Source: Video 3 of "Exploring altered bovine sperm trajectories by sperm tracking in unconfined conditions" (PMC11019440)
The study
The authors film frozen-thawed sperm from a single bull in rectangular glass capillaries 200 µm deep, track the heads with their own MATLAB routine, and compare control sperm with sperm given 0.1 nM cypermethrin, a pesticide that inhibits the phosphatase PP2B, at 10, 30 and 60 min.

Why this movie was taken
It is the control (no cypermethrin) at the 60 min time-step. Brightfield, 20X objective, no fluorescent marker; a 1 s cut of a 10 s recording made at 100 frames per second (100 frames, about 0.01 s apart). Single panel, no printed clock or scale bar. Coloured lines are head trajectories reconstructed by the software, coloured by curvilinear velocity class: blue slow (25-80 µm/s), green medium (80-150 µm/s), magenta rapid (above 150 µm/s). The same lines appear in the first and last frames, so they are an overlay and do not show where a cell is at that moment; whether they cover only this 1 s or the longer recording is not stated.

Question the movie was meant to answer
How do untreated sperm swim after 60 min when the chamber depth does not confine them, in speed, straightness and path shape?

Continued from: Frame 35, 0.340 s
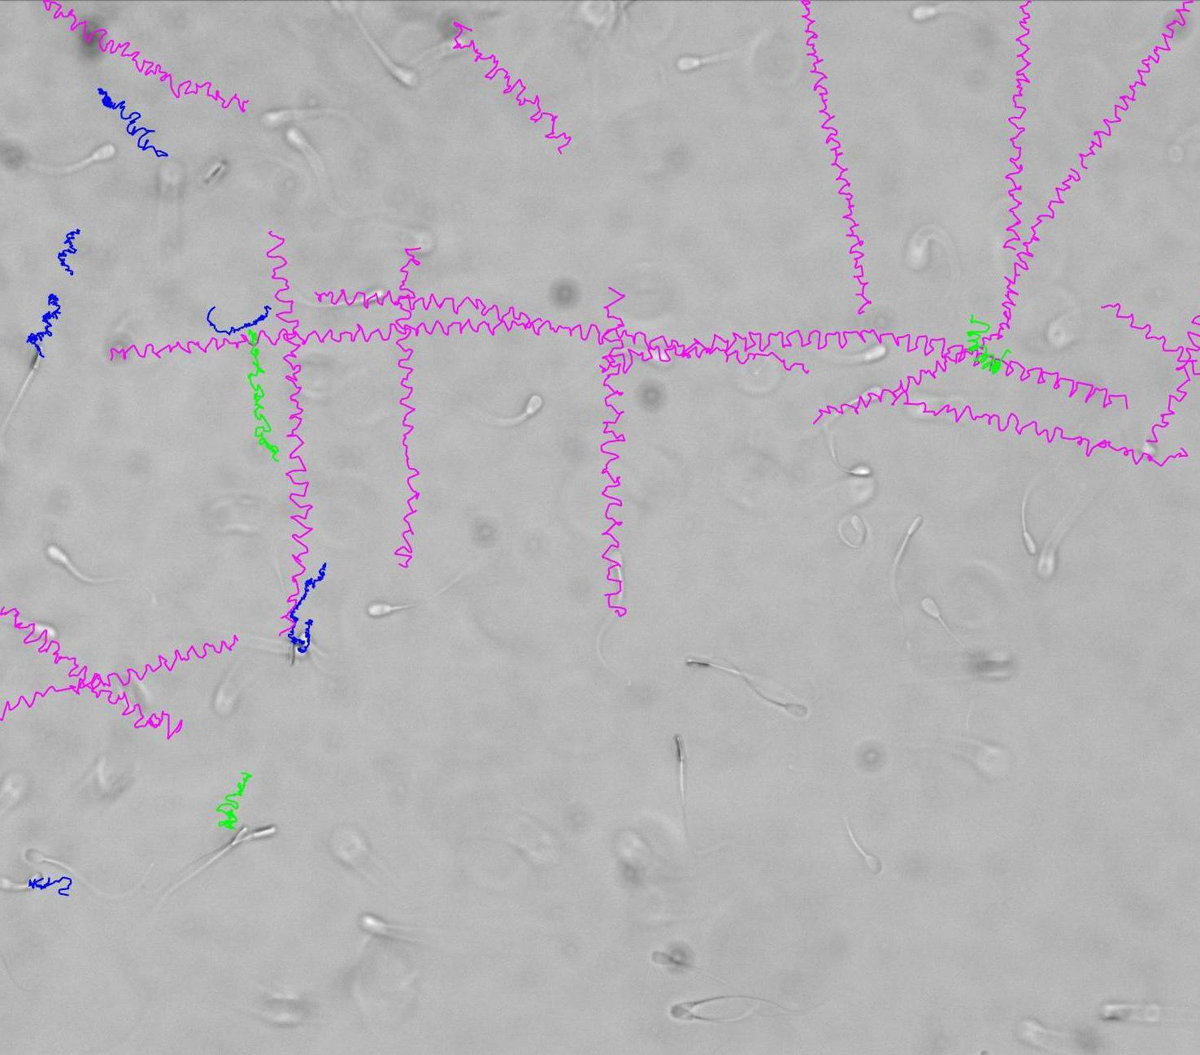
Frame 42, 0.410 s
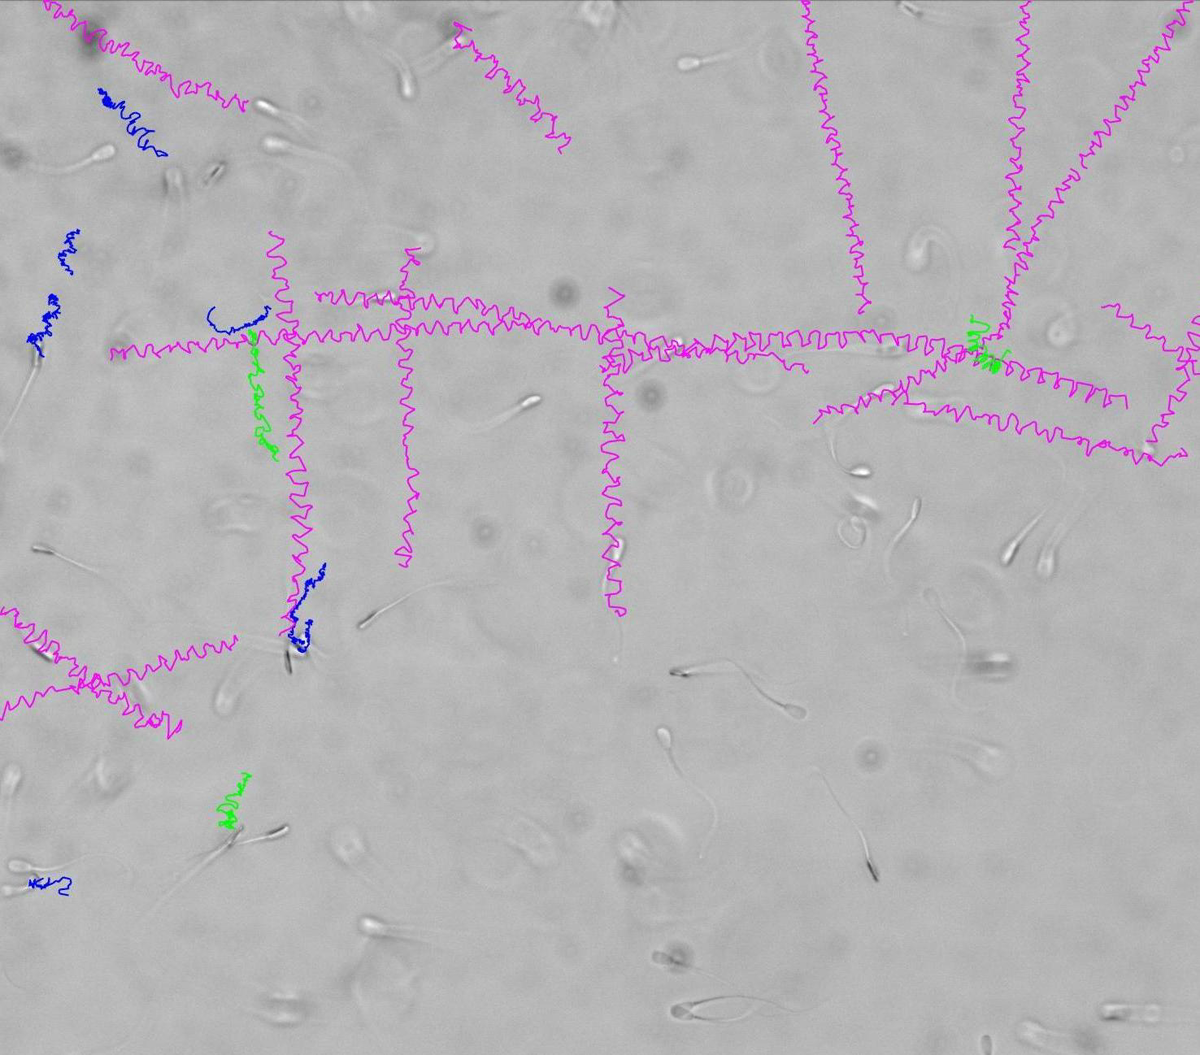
Each swimming sperm seems to keep a rhythm of its own, so the spread in roll timing probably lies partly between cells. The pair's left sperm again shows its dark edge 0.07 s after the last one (0.340, then 0.410 s), passing through a bright narrow head and a broad face. This weakens the idea that its earlier 0.07 s gap was just uneven rotation. A sperm near the left border repeats in 0.05 s and the one left of the pair in about 0.06 s, though a brief edge could be missed.

The pair's left sperm gains about 0.7 head length between these edges; with bull heads a little over 9 µm long (PMC9832681), that is roughly 90 µm/s of net progress. A sperm farther below looks solid dark at 0.350 s but pale-cored with a dark outline by 0.400-0.410 s, as it had around 0.300-0.310 s. Its two edges therefore look different, and 0.05 s separates opposite phases of a cycle of about 0.10 s. Its head barely moves along the path between those opposite phases, but that mixes head swing with progress; over the full cycle it gains about half a head length. The looped cell stays inert.

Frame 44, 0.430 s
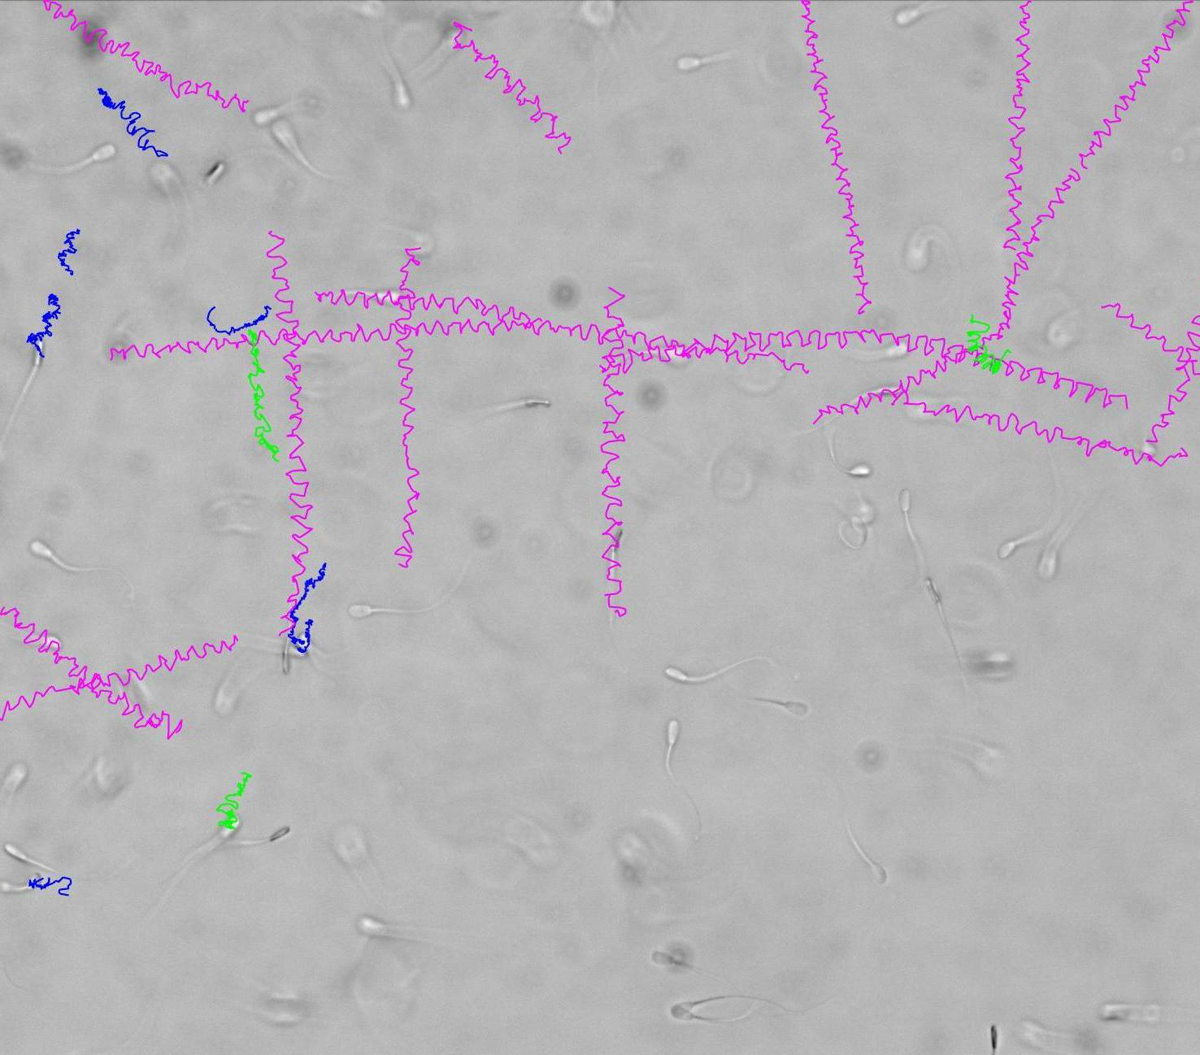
The swimming sperm keep rolling, with the flagellum passing through depth as it bends. The sperm just below the pair goes from face to edge to face by 0.430 s, with the edge at 0.420 s only. At the earlier half-turn rate, a head would rotate roughly 36° between frames, so this brief edge needs no faster spin, and some edges can easily be missed.

The cell farther below it goes from a dark edge at 0.410 s to nearly invisible at 0.420 s, then shows a face. Its tail fades along with the head, which favours a depth excursion, though contrast reversal may contribute to the head's fading. The pair's right sperm loses most of its visible tail by 0.430 s without clear advance, again suggesting a non-planar wave.

The sperm on the rapid path turns from face to edge while moving a fraction of a head length along it. The looped cell remains inert.

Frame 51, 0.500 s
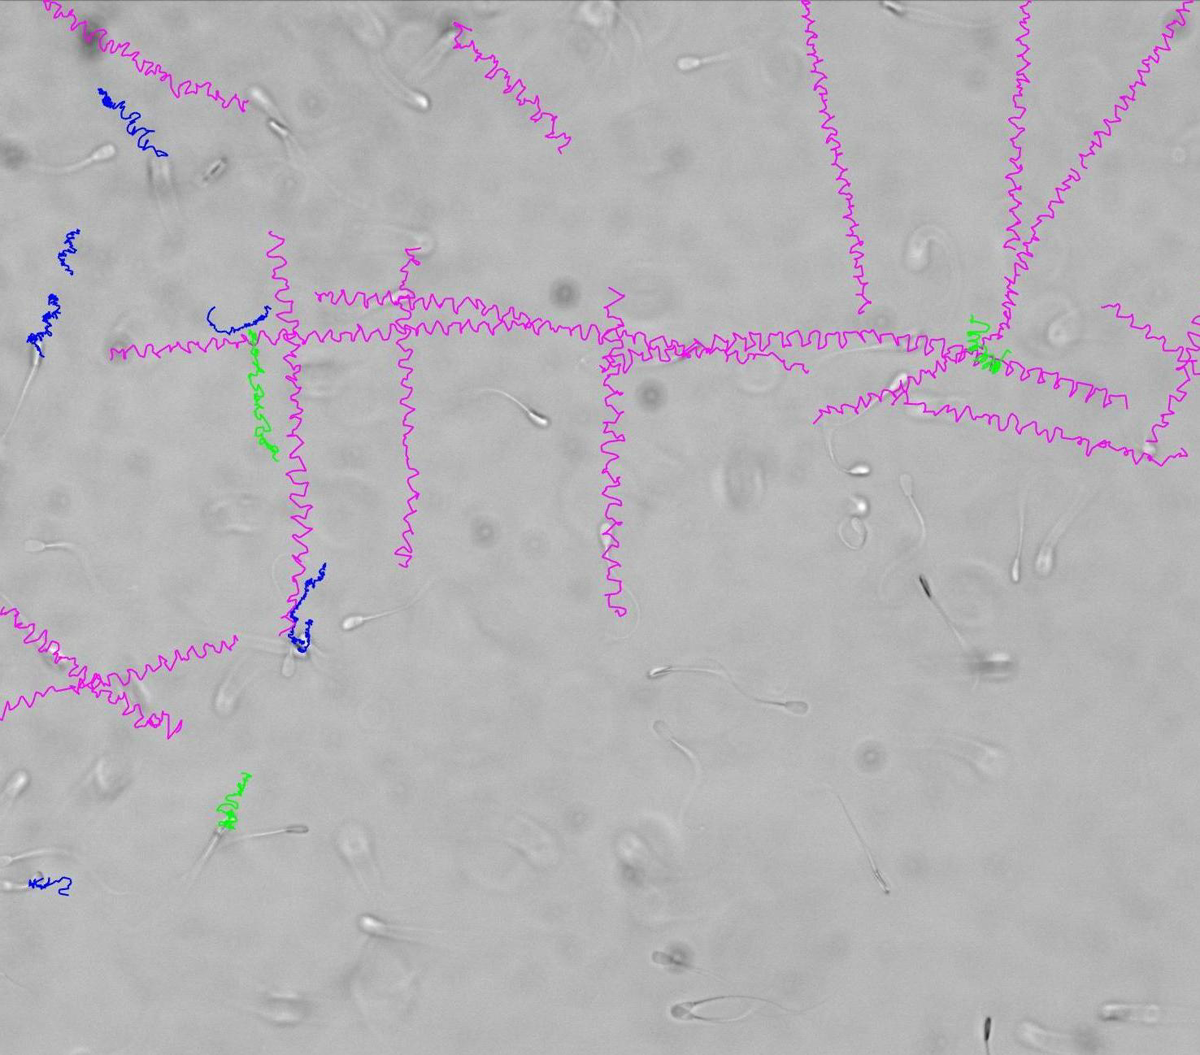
The swimming sperm complete roughly another head swing, but similar motion yields different progress. To the right of the pair, two sperm swim in line: the leader swings its head to one side and back while gaining about three-quarters of a head length, whereas the follower turns from dark edge to face to dark edge over 0.06-0.07 s and gains less than half a head length. In the pair, the left sperm gains most of a head length and the right gains almost none. Their tails overlap in projection, so contact or fluid coupling is possible, but a depth difference cannot be excluded.

In the cell farther below, a dark edge at 0.440-0.450 s gives way to fading at 0.460-0.480 s, then recovery, repeating its earlier edge-fade-face order. Roll and depth movement are probably linked, as in a helical path.

The sperm on the rapid path crosses to its other side by 0.480 s. Beside the coiled-tail sperm, a separate swimmer that had been a soft, elongated blur now shows a compact bright head, probably because it is pitched along the line of sight. The coil itself keeps its shape, so looped and coiled cells still give no sign of beating.

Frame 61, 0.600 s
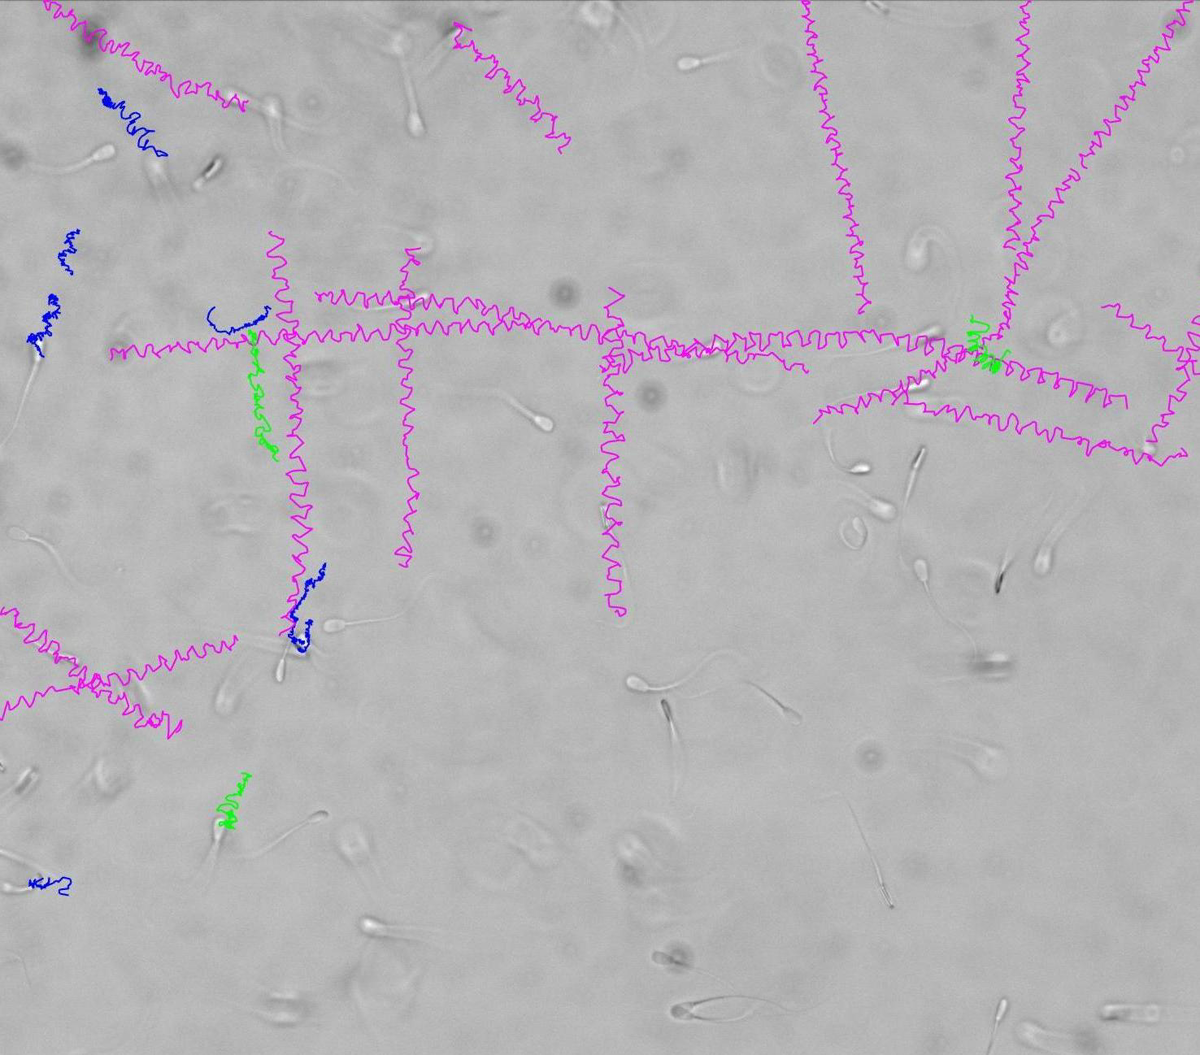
The swimming sperm keep converting beat and roll into progress, and a cell that looked inefficient now gains ground. To the right of the pair, the follower shows dark edges at 0.500 and 0.570 s and moves over half a head length between them. The leader gains a similar distance from edge to edge over about 0.08 s, so their spacing barely changes. Thrust per cycle therefore probably varies over time within a cell, though movement in depth could have hidden the follower's earlier progress.

The pair's left sperm advances nearly a head length while its right partner still only swings its head. As their tails separate in projection without freeing the right cell, mutual contact looks less likely; a weak wave or surface adhesion remains possible.

The swimmer beside the coil turns from a spot at 0.500 s to a broad, soft face with its own trailing tail by 0.600 s, having moved about a head length. That change fits a head tilting from end-on toward side-on, while the coil beside it stays unchanged.

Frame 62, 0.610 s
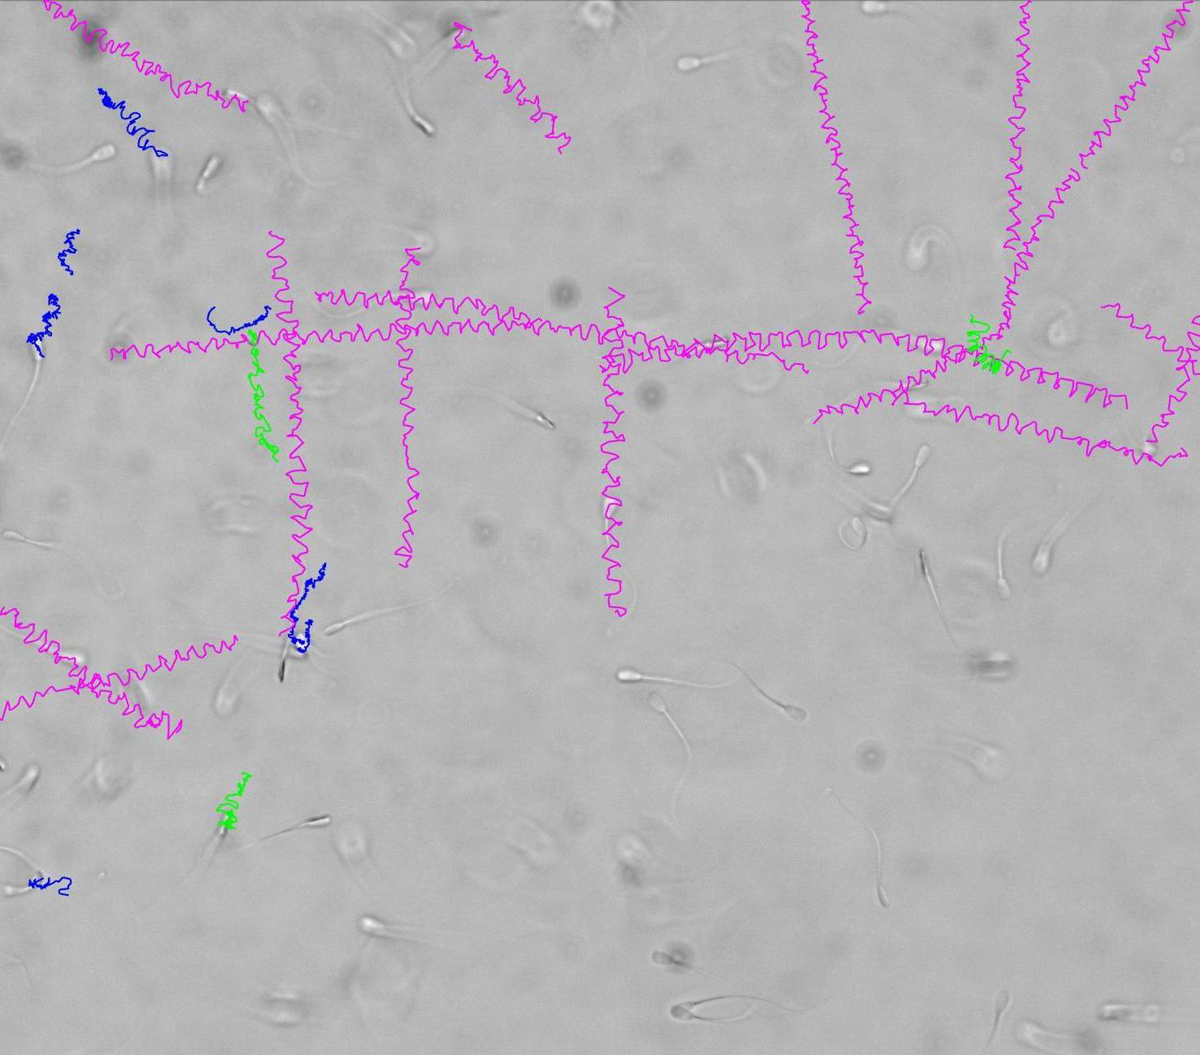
The swimming sperm roll out of step with one another, each apparently driven by its own flagellum rather than a shared flow. To the right of the pair, the leader opens from an edge to a face just as its follower turns from a face to a dark edge. The cell just below the pair opens too, while several others narrow. The earlier half-turn rate gives about 36° in this 0.01 s. An oblique head could turn edge-on within that step, though a brief faster flip is also possible.

The pair's left sperm changes most: its strongly curved tail becomes nearly straight while its head narrows. Active unbending can explain this, but the simultaneous head rotation suggests that part of the bend has turned into the line of sight. Its head also shifts sideways and forward, a movement too brief to separate swing from progress. The coiled cell and the bent-tailed cell above it do not change.

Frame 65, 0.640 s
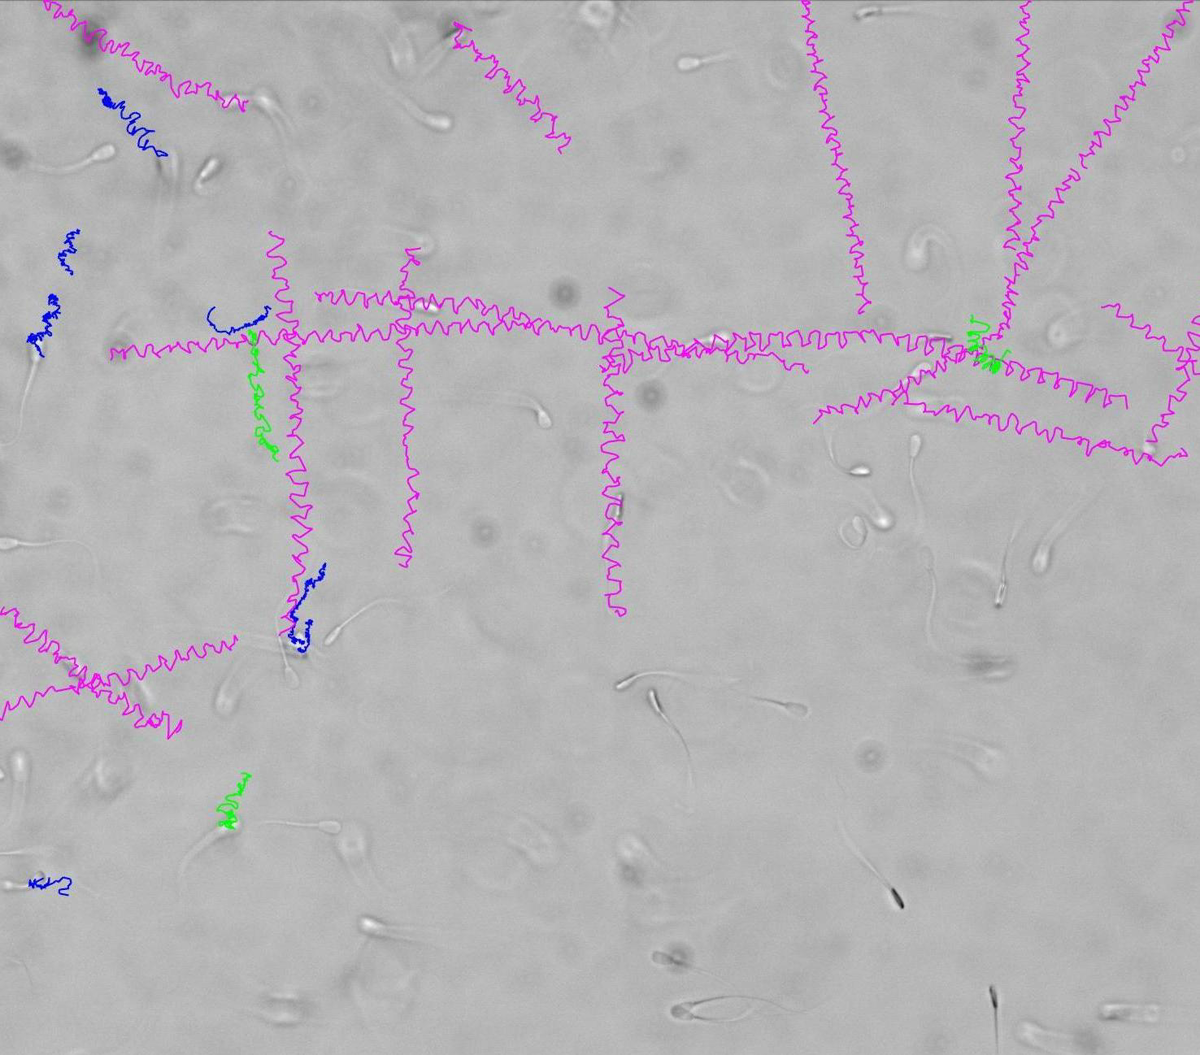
The swimming sperm reverse their flagellar bends as their heads turn. In the pair's left sperm, the tail is gently curved at 0.610 s, straighter at 0.620-0.630 s, then arched the opposite way by 0.640 s, most sharply near the head. That fits a half beat of about 0.03-0.05 s, with a new bend forming in the midpiece, although rolling alone can flip a curve in projection. Its dark edge at 0.620-0.630 s falls where its earlier 0.07 s rhythm predicts.

The cell farther below repeats edge, fade, face, then dark edge within 0.03 s. Its tail fades with its head at 0.620 s, again favouring a helical excursion in depth. Its head moves sideways more than forward, so this segment mostly adds to curvilinear distance.

The pair's right sperm keeps its face and position while its tail shortens in view, so bending out of focus still brings no progress. The coiled cell is unchanged.

